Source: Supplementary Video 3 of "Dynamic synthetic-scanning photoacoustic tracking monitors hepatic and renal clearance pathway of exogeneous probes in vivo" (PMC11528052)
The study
The authors use photoacoustic tomography (laser pulses in, ultrasound detected by a 512-element ring) to follow injected probes and drugs through the liver and kidneys of living, anaesthetised nude mice.

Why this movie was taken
It is part of the basic description of the method, using the small-molecule dye A1094, injected through the tail vein and imaged at 1064 nm. One panel shows a cross-section of the trunk at liver level. Grey is the endogenous signal, mainly blood vessels (scale 0 to 1). Colour, blue (low) to red (high), is labelled drug concentration (0 to 1); by the methods it is the signal change from the pre-injection baseline, laid over the grey image. A key lists abbreviations for aorta, liver vessels and vena cava; text with these abbreviations also appears below the image. Laser rate 20 Hz; the printed clock runs from 00:00 to 53:27 s, probably seconds and hundredths. Scale bar 2 mm.

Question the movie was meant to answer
When and where does the dye signal appear in the liver section after injection, and how does it change with time?

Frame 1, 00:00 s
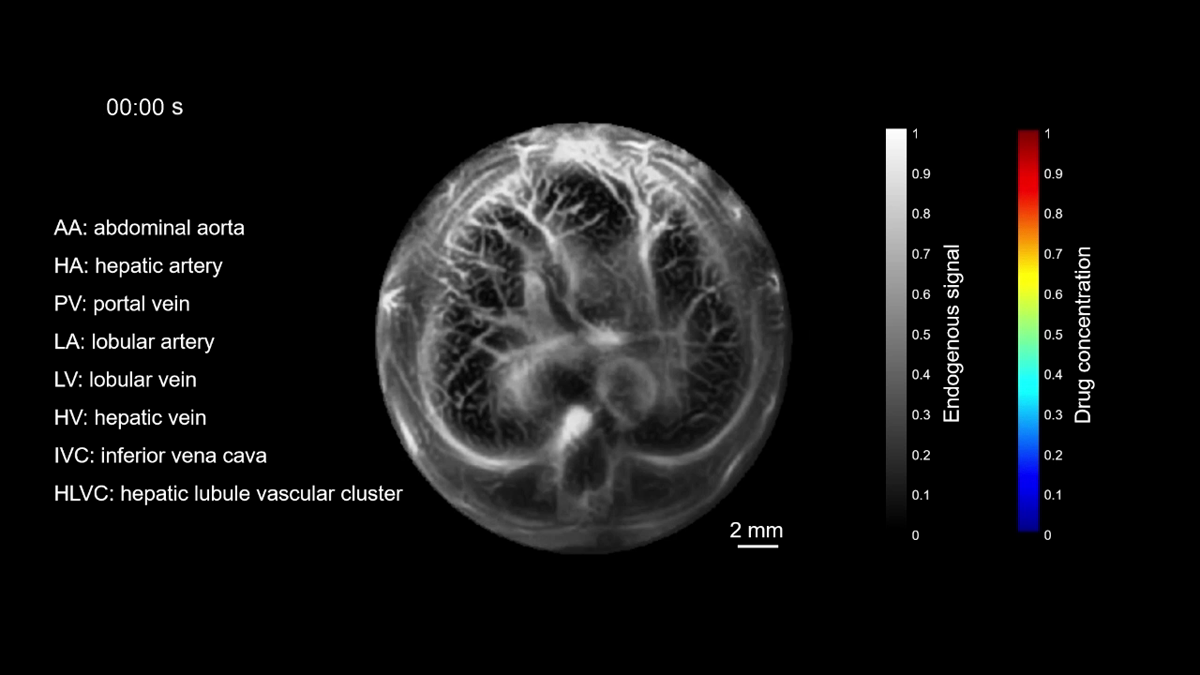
The liver of a living, anaesthetised mouse is shown before any dye has reached it, with blood as the main source of contrast. It has two inputs: from other work, the portal vein brings most of the blood, from gut and spleen, and the hepatic artery, fed by the aorta, brings the rest. Both empty into the sinusoids, where leaky endothelium lets solutes reach the hepatocytes, and the blood leaves by hepatic veins into the vena cava.

Here, large trunks fork into finer branches that reach the edges of the lobes, while the parenchyma between them gives little signal. The strong oval signal just in front of the spine is probably the aorta; the ring-like structure beside the midline could be stomach or another hollow organ, and I cannot tell portal from hepatic veins by shape alone.

A1094 entering the tail vein should ascend the vena cava, cross the heart and lungs, and come back through the aorta, reaching the liver first by artery and later through the gut and portal vein. Order of arrival can therefore help separate these vessels, and persistence can hint at retention. No drug signal overlies any vessel now, so this is the baseline.

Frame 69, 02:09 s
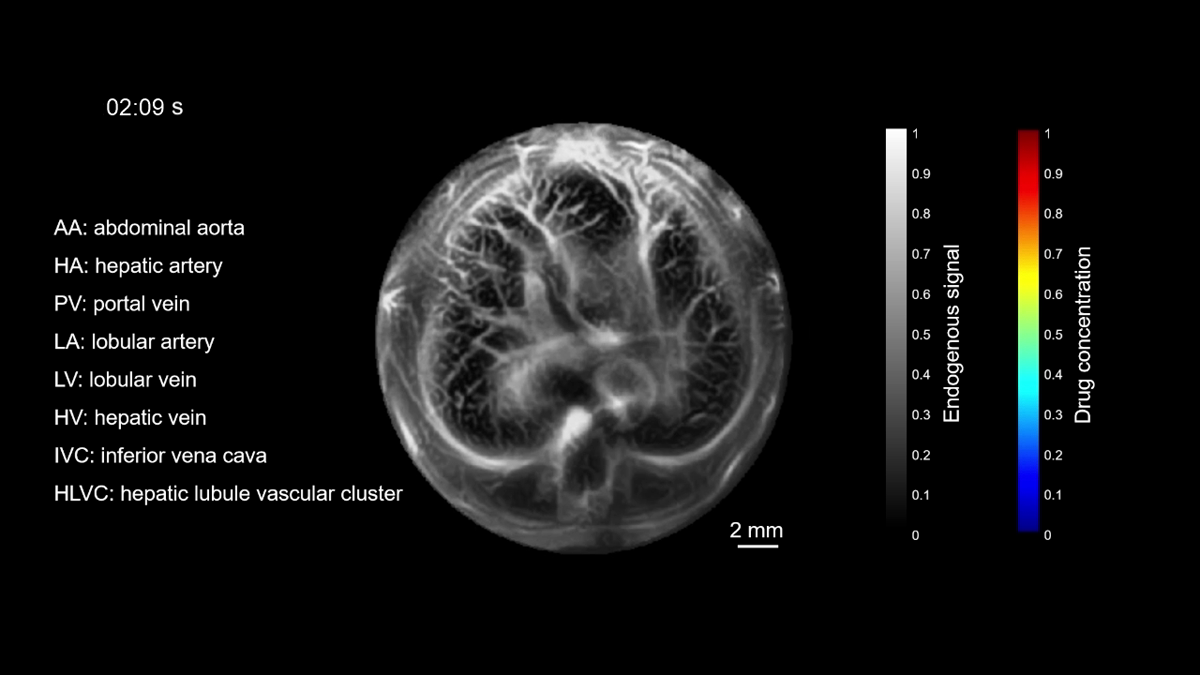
The dye is probably just reaching the section, but the movie does not yet establish this. One small spot at the spinal edge of the ring-like structure doubles in brightness within about 0.1 s, and the nearby wall brightens more weakly, while the bright oval in front of the spine, the hilar trunks and the lobar branches look much the same. A local rise without a matching change in the other vessels would fit a first bolus of A1094 entering one vessel, probably an artery, after passing through heart and lungs.

However, no drug signal overlies the spot, and its site had already brightened a little about half a second earlier, when the section shifted slightly, so a vessel carried into the plane by breathing, a heartbeat or gut movement could look the same. If the spot is dye, it should soon gain drug signal and be followed by the hepatic branches; if motion, it should fade or recur.

The bright oval shows no rise before the spot does. That weakens my naming of it as aorta, and if it is instead a vein, the dye's inbound passage through it has not been seen either. The lobes themselves show no uptake.

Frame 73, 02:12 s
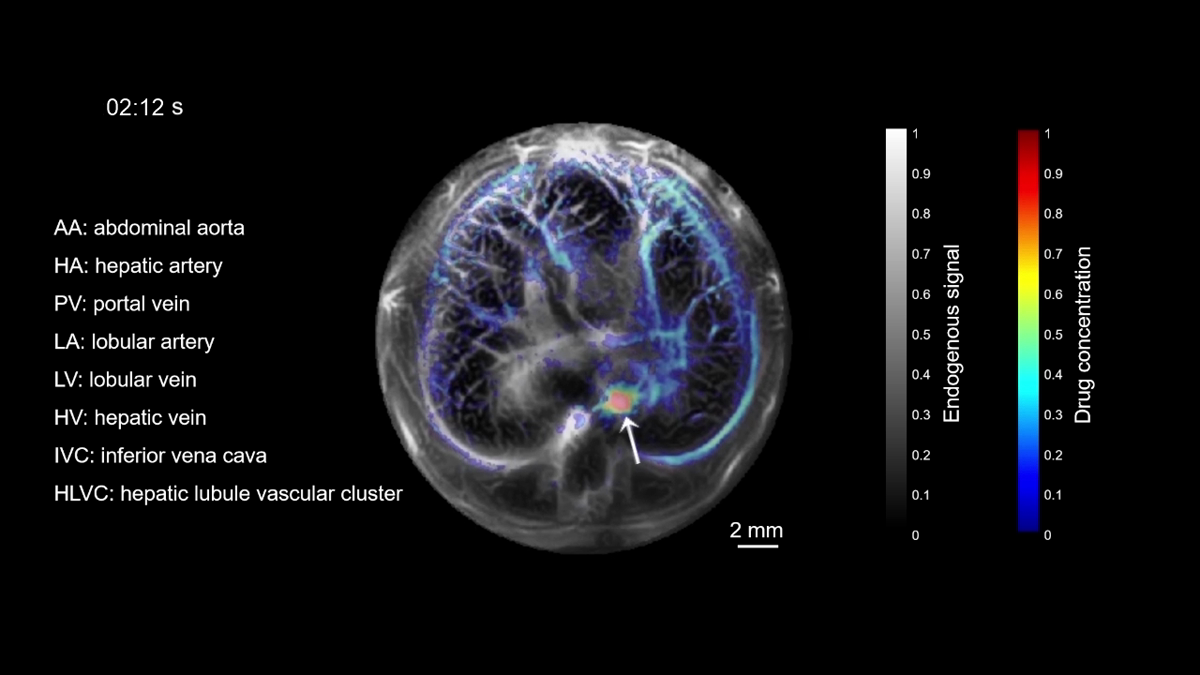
A1094 is now most concentrated in a probable artery beside the spine, which supports the earlier suggestion that the bolus is arriving after crossing the heart and lungs. The spot that had brightened now carries drug signal near the top of the scale and is marked by the authors' arrow. It is therefore probably the abdominal aorta; the larger oval nearer the midline gains little, so my naming of that oval as aorta now looks wrong.

Weaker signal lies along branching vessels, mostly in the lobes on the aorta's side, and along the body wall, while the parenchyma between branches stays largely unlabelled. This would fit early hepatic-artery filling, before uptake by hepatocytes. But blood cannot fill these trees in about 0.1 s, so the map was probably switched on here and gives no order of arrival. The ring-like structure has also faded, so movement may contribute to the weak signal, especially at the lobe margins.

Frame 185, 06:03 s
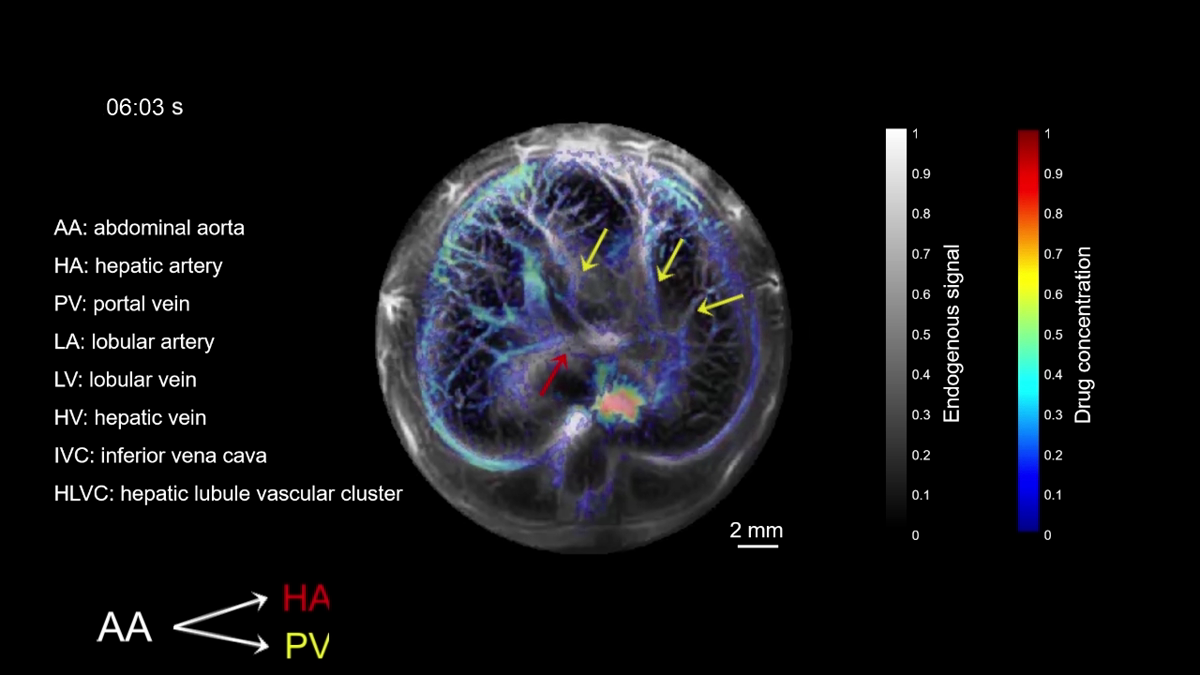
The aorta is still delivering A1094-rich blood about four seconds on: its signal stays near the top of the scale, with a wider fringe. The authors now label two routes from it, to the hepatic artery (HA) and the portal vein (PV). A small region just in front of the aorta also gains signal and keeps it, probably an arterial branch toward liver or gut.

In the lobes, drug signal weakens along the aorta-side branches, including the marked PV vessels, and rises in the opposite lobes, mostly in the last half-second, when the largest trunk there goes from about 0.15 to 0.3. Redistribution of blood could do this, but the body wall shifts the same way, so breathing or slight rotation probably contributes. The marked HA is barely labelled. The two routes fit known anatomy, but these frames do not show dye passing through the gut, and the parenchyma shows no clear uptake.

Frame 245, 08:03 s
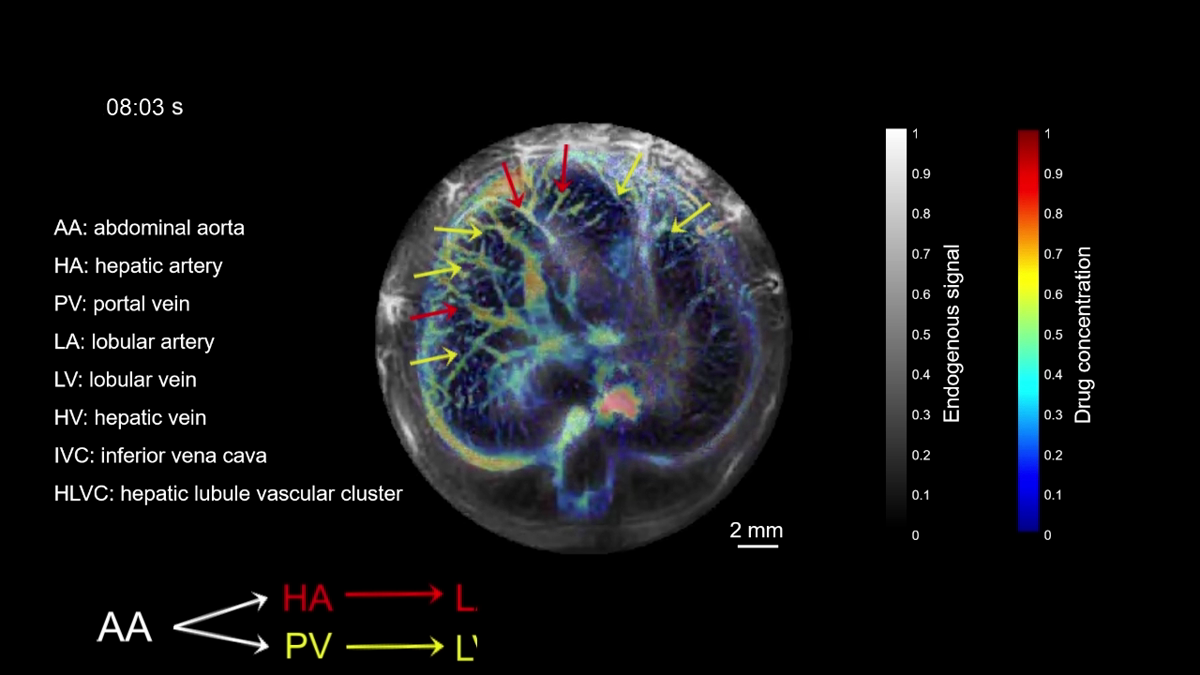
The liver's vascular tree is now filling from its trunks out to its fine branches, and its inflow probably now includes portal blood. The vessels do not start together. The largest trunk in the lobes opposite the aorta, already near 0.3 at 06:03, leads and reaches about 0.7; the vessel crossing the hilum and the central vessel where it ends start from almost nothing and reach about 0.5. Branches and finer twigs toward the lobe edges follow, and low signal appears in the tissue between them. The rise comes in steps and holds, while vessels keep their positions, so motion alone is a weaker explanation.

The authors mark peripheral branches as fed by HA or PV, apparently lobular arteries and veins. These frames cannot verify that split: arterial and portal branches usually run side by side, and both groups brighten together. The body wall also rises, so part of this is systemic recirculation. On the aorta's side, deep branches stay weak.

The midline oval fills only now, from about 06:27 to near 0.5, some four seconds after the aorta. It also did not brighten in the endogenous image before the aorta did, so the dye's inbound journey through it is not seen. Signal between vessels could be sinusoidal blood or noise; hepatocyte uptake is not shown.

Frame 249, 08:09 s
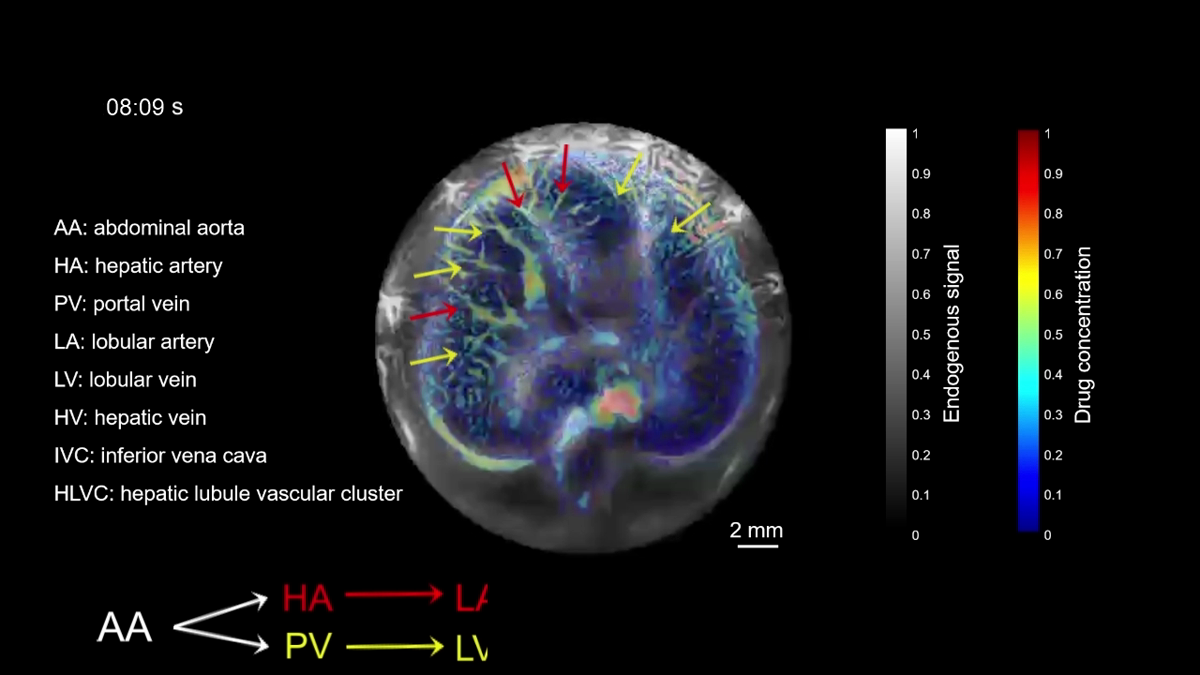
The liver has most likely just moved with a breath, because its drug map reorganises within about 0.1 s, too fast for blood to fill or empty these trees. On the aorta's side, the lobes abruptly gain weak, diffuse signal (mostly below 0.3) and short streaks along their outer edge. In the opposite lobes, long continuous branches break into short segments, and the hilar trunk loses its link to the hindmost branches. The aorta, held against the spine, stays near the top of the scale in the same place, as expected if the diaphragm pushes mainly the soft liver through the plane.

Subtracting a baseline taken in another breathing position would then create false gains and losses, so the diffuse signal is not good evidence of sinusoidal filling or hepatocyte uptake. The oval in front of the spine also dims.

If this is a breath, the previous pattern should return.

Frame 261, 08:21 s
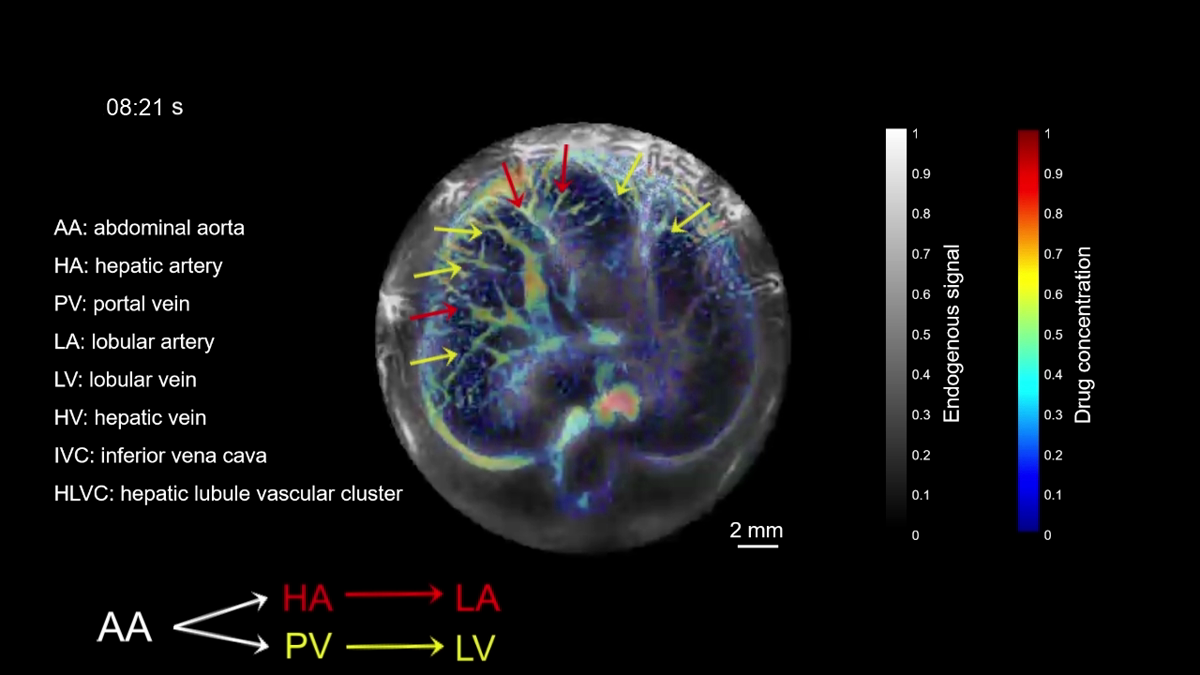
The liver has settled back after a breath, and most of its dye-filled vessels are in register again. Within about 0.1 s, the diffuse signal clears from the deep lobes on the aorta's side, most of the streaks along their outer edge fade, and the broken branches in the opposite lobes rejoin. The hilar trunk regains its link to the hindmost branches, and the midline oval recovers to about 0.4. Over the next 0.3 s the pattern mostly holds, although the oval and the hilar vessel sag briefly, so the liver may not be fully still. The aorta stays near the top of the scale throughout. A brief excursion followed by a longer pause is typical of anaesthetised mice.

This return confirms that the diffuse signal was not A1094 entering sinusoids or hepatocytes. Because the excursion was so short, rises that held before it are better explained by vessel filling, although a slow shift in resting position remains possible. The deep aorta-side lobes are still barely labelled, and neither parenchymal uptake nor hepatic-vein outflow is shown.

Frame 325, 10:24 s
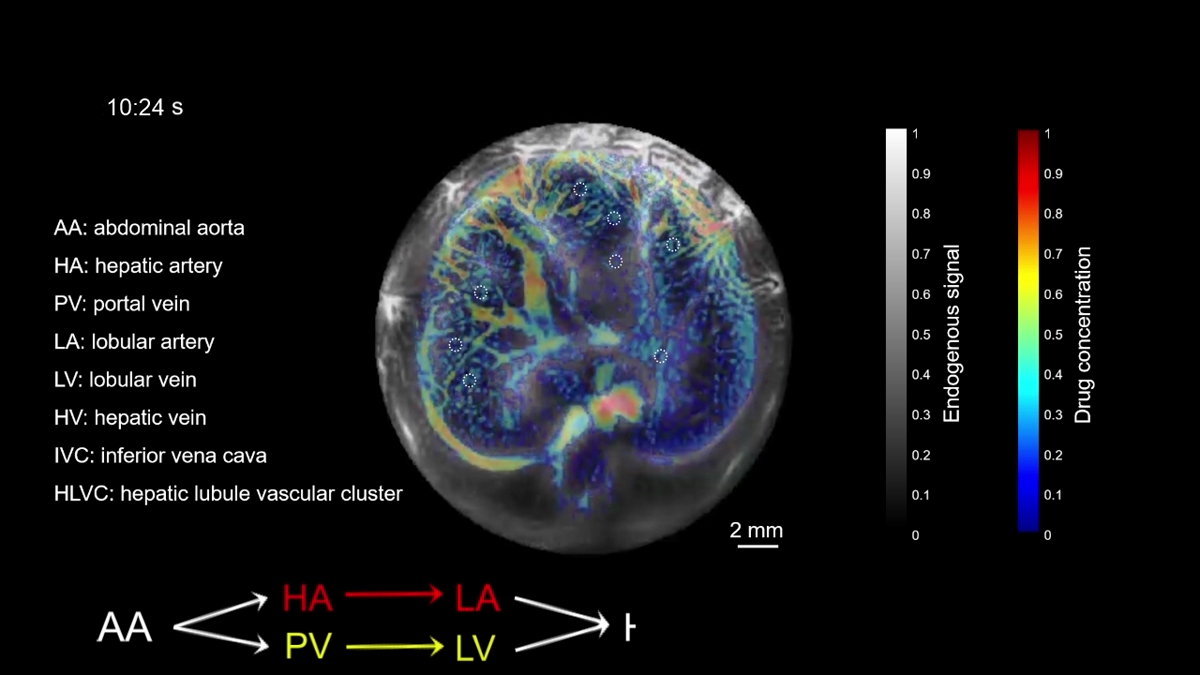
The liver's larger vessels keep filling for most of these two seconds, and the caval side fills with them. The hilar trunk rises from about 0.6 to 0.75, and the oval in front of the spine climbs even faster, from about 0.3 to 0.6 or more by 09:18, while vessels hold their positions. Twigs toward the lobe margins strengthen, and low signal between the branches of the opposite lobes rises slightly, so A1094 may be reaching small vessels there. Continued portal inflow fits this, with the aorta still near the top of the scale; blood from the hindquarters could also load the oval.

Faint specks spread into the deep aorta-side lobes, and in the last 0.4 s weak signal abruptly covers them and spreads between branches elsewhere. The authors circle spots here, probably lobule clusters (HLVC), whose blood would lie in sinusoids. However, the earlier breath also produced diffuse aorta-side signal, marginal streaks and a dimmer oval, and all three appear again, the oval falling to about 0.4. Unlike then, the opposite-lobe branches stay mostly continuous, so motion is the likelier cause on the aorta's side. Only signal that persists through the next respiratory pause would support sinusoidal filling, and even that would not show hepatocyte uptake.

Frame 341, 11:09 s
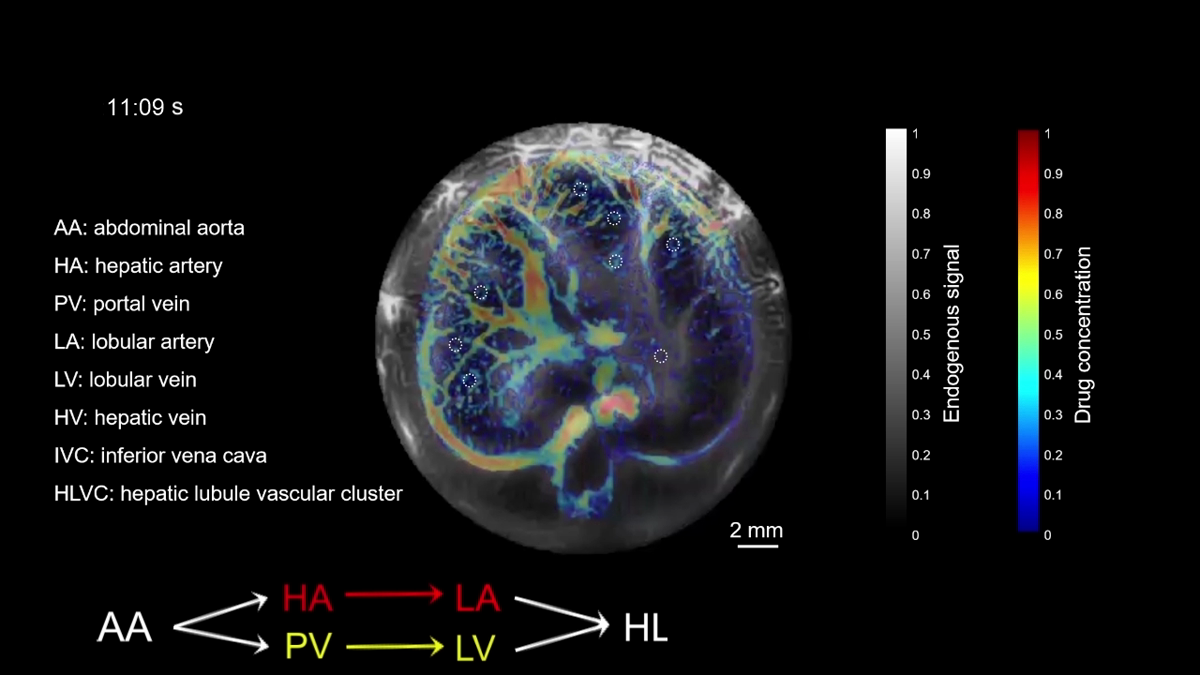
The liver has probably settled back into its resting position, and that tests the suspected sinusoidal filling. The diffuse signal in the aorta-side lobes wavers for about 0.4 s, then largely clears within 0.1 s, while the oval in front of the spine recovers to about 0.6 and the hilar trunk and its branches sharpen. Blood cannot wash out of a whole lobe that fast, so most of that signal came from motion, and the authors' circled spot there is left almost empty.

In the opposite lobes the outcome differs. Low signal between branches persists near several circles, averaging about 0.17 both during the displacement and after it. This allows lobular (HL) blood filling but does not separate it from small vessels, blur or noise. The trunk holds its gain, reaching about 0.8 in places, so vessel filling survives the test. The aorta stays near the top of the scale, so dye delivery continues. Hepatocyte uptake and hepatic-vein outflow remain unshown.

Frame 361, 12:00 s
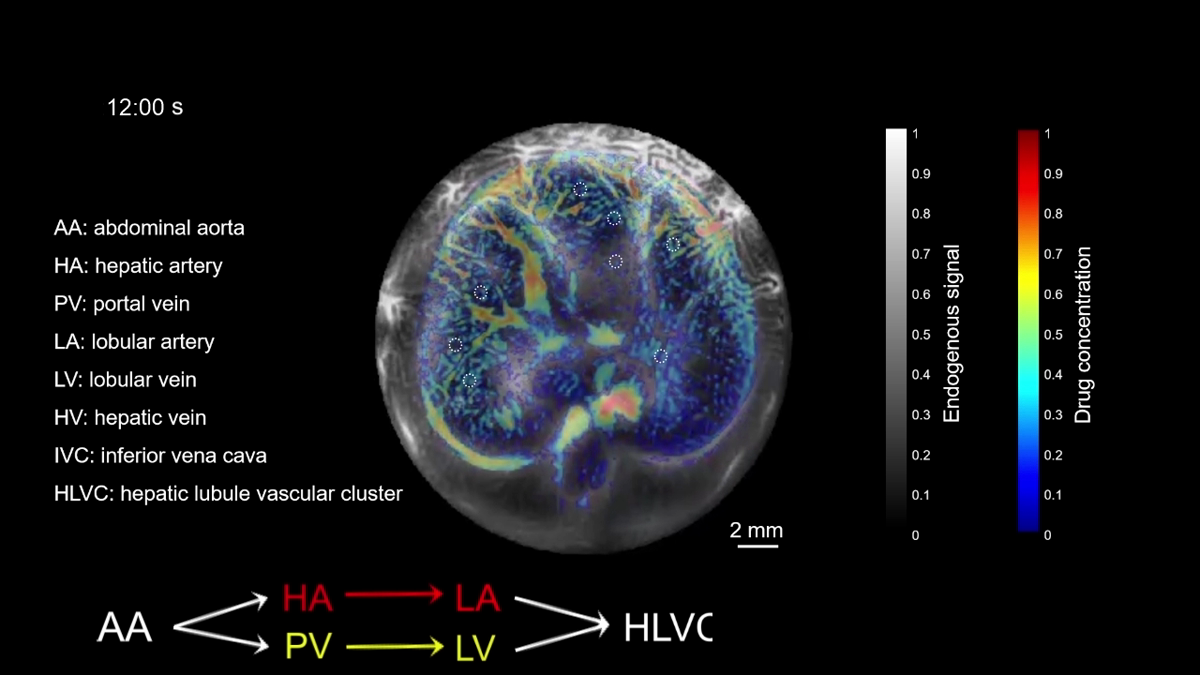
The liver has probably been displaced by another breath, its third clear excursion in about 3.5 s. For about 0.4 s its vessels hold position and signal, then within roughly 0.2 s weak A1094 signal covers the deep aorta-side lobes, with streaks along their outer edge. At the same time the opposite-lobe branches break up and the hilar trunk loses its hindmost link, exposing tissue with endogenous signal but little drug signal. The body wall and the tissue around the spine lose signal in the same step. Blood flow could not fill some tissue and empty other tissue so abruptly, but a shifted plane compared with a fixed baseline could.

The circled aorta-side spot gains signal just as the authors complete the HLVC label, so this frame alone cannot show lobular filling. The streaks do reach about 0.4, above the first breath's level, which may mean more dye in small vessels or just a deeper breath. The aorta stays near the top of the scale; hepatocyte uptake remains unshown.

